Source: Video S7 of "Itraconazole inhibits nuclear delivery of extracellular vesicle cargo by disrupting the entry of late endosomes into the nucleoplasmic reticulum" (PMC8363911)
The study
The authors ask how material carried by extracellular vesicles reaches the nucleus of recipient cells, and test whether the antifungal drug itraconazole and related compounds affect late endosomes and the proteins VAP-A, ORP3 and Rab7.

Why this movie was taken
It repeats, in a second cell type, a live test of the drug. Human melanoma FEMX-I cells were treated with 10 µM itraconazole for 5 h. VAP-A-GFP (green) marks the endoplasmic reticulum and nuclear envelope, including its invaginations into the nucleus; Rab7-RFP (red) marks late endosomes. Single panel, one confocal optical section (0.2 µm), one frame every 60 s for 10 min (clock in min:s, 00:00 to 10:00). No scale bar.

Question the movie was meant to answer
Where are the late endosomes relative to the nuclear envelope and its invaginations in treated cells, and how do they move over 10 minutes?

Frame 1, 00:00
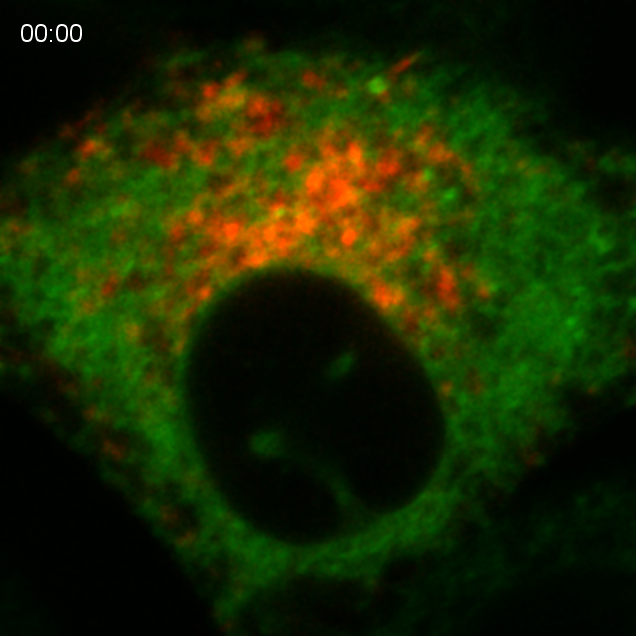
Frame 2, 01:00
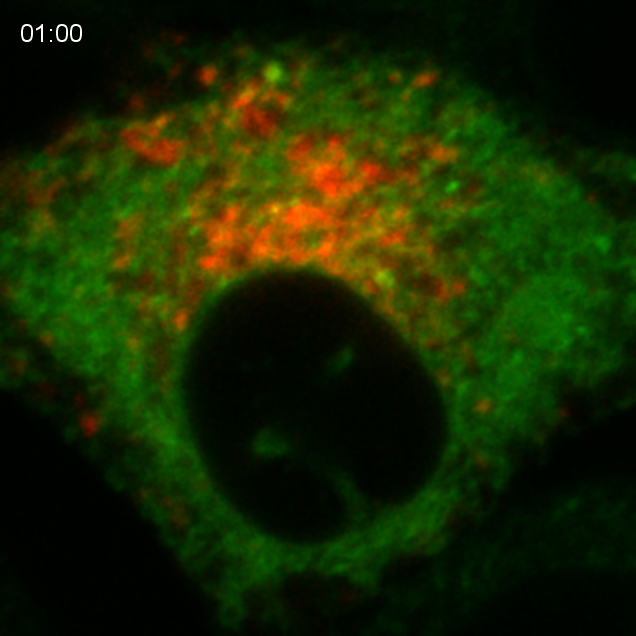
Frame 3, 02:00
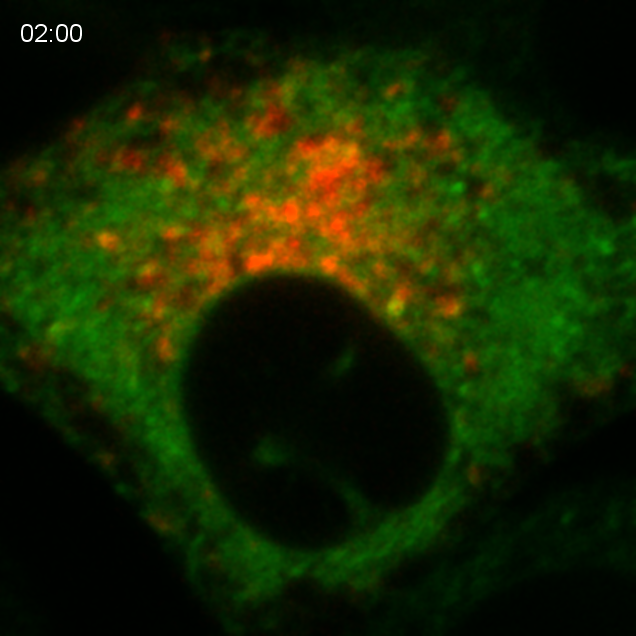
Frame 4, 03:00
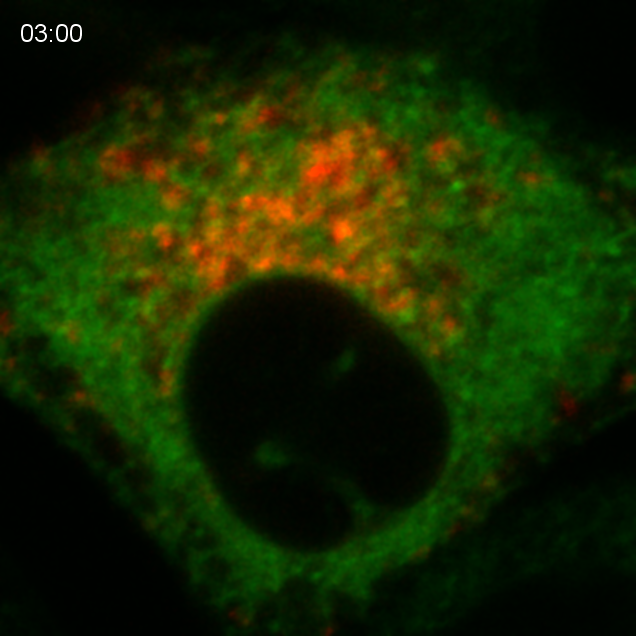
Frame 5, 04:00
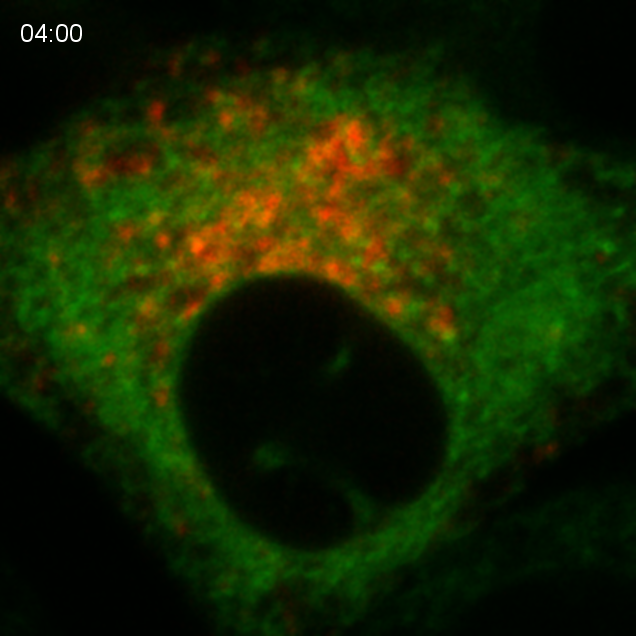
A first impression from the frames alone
The curved fold's stalk is a single thin line, so it may be too narrow for a late endosome whatever the drug does. Seen: the stalk appears as one narrow VAP-A line in every frame where it is clear, with no resolved pair of walls or lumen, and the swelling looks filled rather than hollow. Rab7 compartments come near the mouth late in the movie and none appears inside. Established: nuclear invaginations include folds of the inner membrane alone and folds of both membranes with a cytoplasmic core; only the second can admit an endosome. Inference: lack of entry could reflect fold type or a closed core rather than blocked VAP-A, ORP3 and Rab7 docking. Itraconazole could itself narrow the folds, a different mechanism from blocked docking.

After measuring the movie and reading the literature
Nuclear fold looks thin, but not shown too narrow
In one drug-treated melanoma cell the fold reaching into the nucleus looks like one unresolved line, but so do the folds of one untreated cell and one cell given the inactive drug metabolite, both of which carry late-endosome signal, so the look of the fold does not show it is too narrow.

Late endosomes enter nuclear folds in untreated cells, and the paper reports that itraconazole stops this by blocking Rab7-ORP3 binding. The first reader saw that this cell's curved fold is a single line and asked whether it is simply too thin. The tests that would settle that (electron microscopy, a cytoplasmic marker, fold-type labels, many cells) cannot be run here, so what follows judges only whether this movie is evidence for it.

The single line is real: one VAP-A peak crosses the stalk in 11 of 11 frames, and no Rab7 punctum of ordinary brightness lies inside, although a very dim one at 05:00 or 06:00 is not excluded. 'Thin' and 'filled' do not hold. Stalk width is mostly 14-21 px, while the narrowest puncta are about 9 px and the median 12.5-13.5 px; the swelling's centre is flat in some frames and peaked in others.

The sister movies decide it, with one cell each. Fig. S5d identifies this cell as itraconazole, s008 as DMSO and s001 as hydroxy-itraconazole. All 3 of 3 folds are single unresolved lines. The DMSO fold, 14-29 px, has strong Rab7 (axial red 18-77). The hydroxy-itraconazole fold is thinnest, 12-16 px, and has red signal of 9.5-28 over a flank of about 7-10, weak at 00:00. The itraconazole stalk has 2-3. Neither a single-line look nor this apparent width predicts exclusion in these three cells. Simulated walls merge below about 0.4-0.6 um, and published folds of both types measured about 0.2-0.3 um in other cells, so this microscope cannot separate them.

Why Rab7 is absent in this fold is untested. Rab7 near its mouth is 0.17-0.29 of the cell mean, against about 1.0-1.2 in DMSO and 0.4-0.5 in hydroxy-itraconazole. Few endosomes had a chance to enter, though bright ones came near in 4 of 11 frames, and low supply may be a drug effect. Faint red in the swelling does not favour a cytoplasmic core, and the paper reports larger Rab7 structures under itraconazole, although puncta widths here barely differ. A type I or closed fold, or a size effect, therefore stays open.

The paper shows this fold and quantifies the loss in SW480 cells. I found no fold width or size-exclusion argument in what I read, nor in three searches; Fig. 8 and S7 images were not opened. The finding is mainly an optical limit and leaves the docking explanation neither supported nor weakened.

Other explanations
1. Few endosomes near the mouth in this 1 cell, about 35% as a contributor. For: mean red within 60 px of the mouth is 0.17-0.29 of the cell mean, versus 1.01-1.16 in 1 DMSO and 0.41-0.53 in 1 H-ICZ cell. Against: bright puncta come within 40 px in 4 of 11 frames without entering; Fig. 5c shows a population effect in SW480; low supply could itself be a drug effect. Mouth positions were set by hand.
2. Inner-membrane-only fold or closed core, about 10%; untested. For: dimmer than the DMSO stalk (peak about 7-35 versus 14-64 grey levels, expression not matched) and Rab7-negative. Against: open, widening mouth. Neutral: faint red/green in the swelling (0.06-0.15; lower than or overlapping cytoplasm 0.10-0.15); being lower in 7-8 of 11 frames it does not favour a cytoplasmic core, and bleed-through is uncalibrated.
3. ICZ narrows folds, about 3%. Against: the 1 ICZ stalk is wider than the 1 H-ICZ stalk, and similar to or slightly narrower than the 1 DMSO stalk. The slight DMSO difference is within overlap. No population test.
4. ICZ enlarges endosomes so they no longer fit, about 10%. For: larger Rab7+ structures in the Fig. 8 text and larger CD63+ ones in the Fig. S7 legend. Against: punctum median minor width is 12.5 px ICZ, 13.3 DMSO, 11.7 H-ICZ (1 cell each); the comparison with H-ICZ alone goes slightly the other way.

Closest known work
Nearest: PMC8363911 (opened), the source: same fold, same Rab7 absence, cause given as blocked Rab7-ORP3 binding; no fold width found in what I read.
PMC9243388 (passages opened): type I folds 208 +/- 26 nm, type II 326 +/- 26 nm by EM in lovastatin-treated CHO cells; same question of type and calibre, different cell and drug, both below this movie's resolution.
PMC10415338 (passages opened): ICZ and PRR851 remove HIV-1 integrase and Rab7 from SUN2+ folds in HeLa; docking account.
PMC12224920 (passages opened): review; 'narrow compartment', docking account.
PMC5362417 (opened, only one passage returned): original endosome-in-fold report. PMC7563309 (abstract only).
Left as new: only a rough comparison of apparent fold widths in 3 cells, which goes against the proposal.

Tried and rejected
Two-wall search in averaged profiles: none resolved, and the simulation shows none need be. Ridge re-centring can bias width, so ranges are given; fits at the faint deep end (up to 33 px) and in late DMSO frames are unreliable (one fit failed). Phase-correlation registration followed the rim, not the fold, and was dropped. Red/green ratio as a test for a cytosolic core: inconclusive. Saturation: none in green. Bleaching: mean green 42.5 to 36.9, red 27.4 to 19.3, too little to hide an ordinary punctum, though dim ones could be missed. Endosome entries into folds were not tracked or counted by me; movement in sister folds rests on the paper's arrowheads.

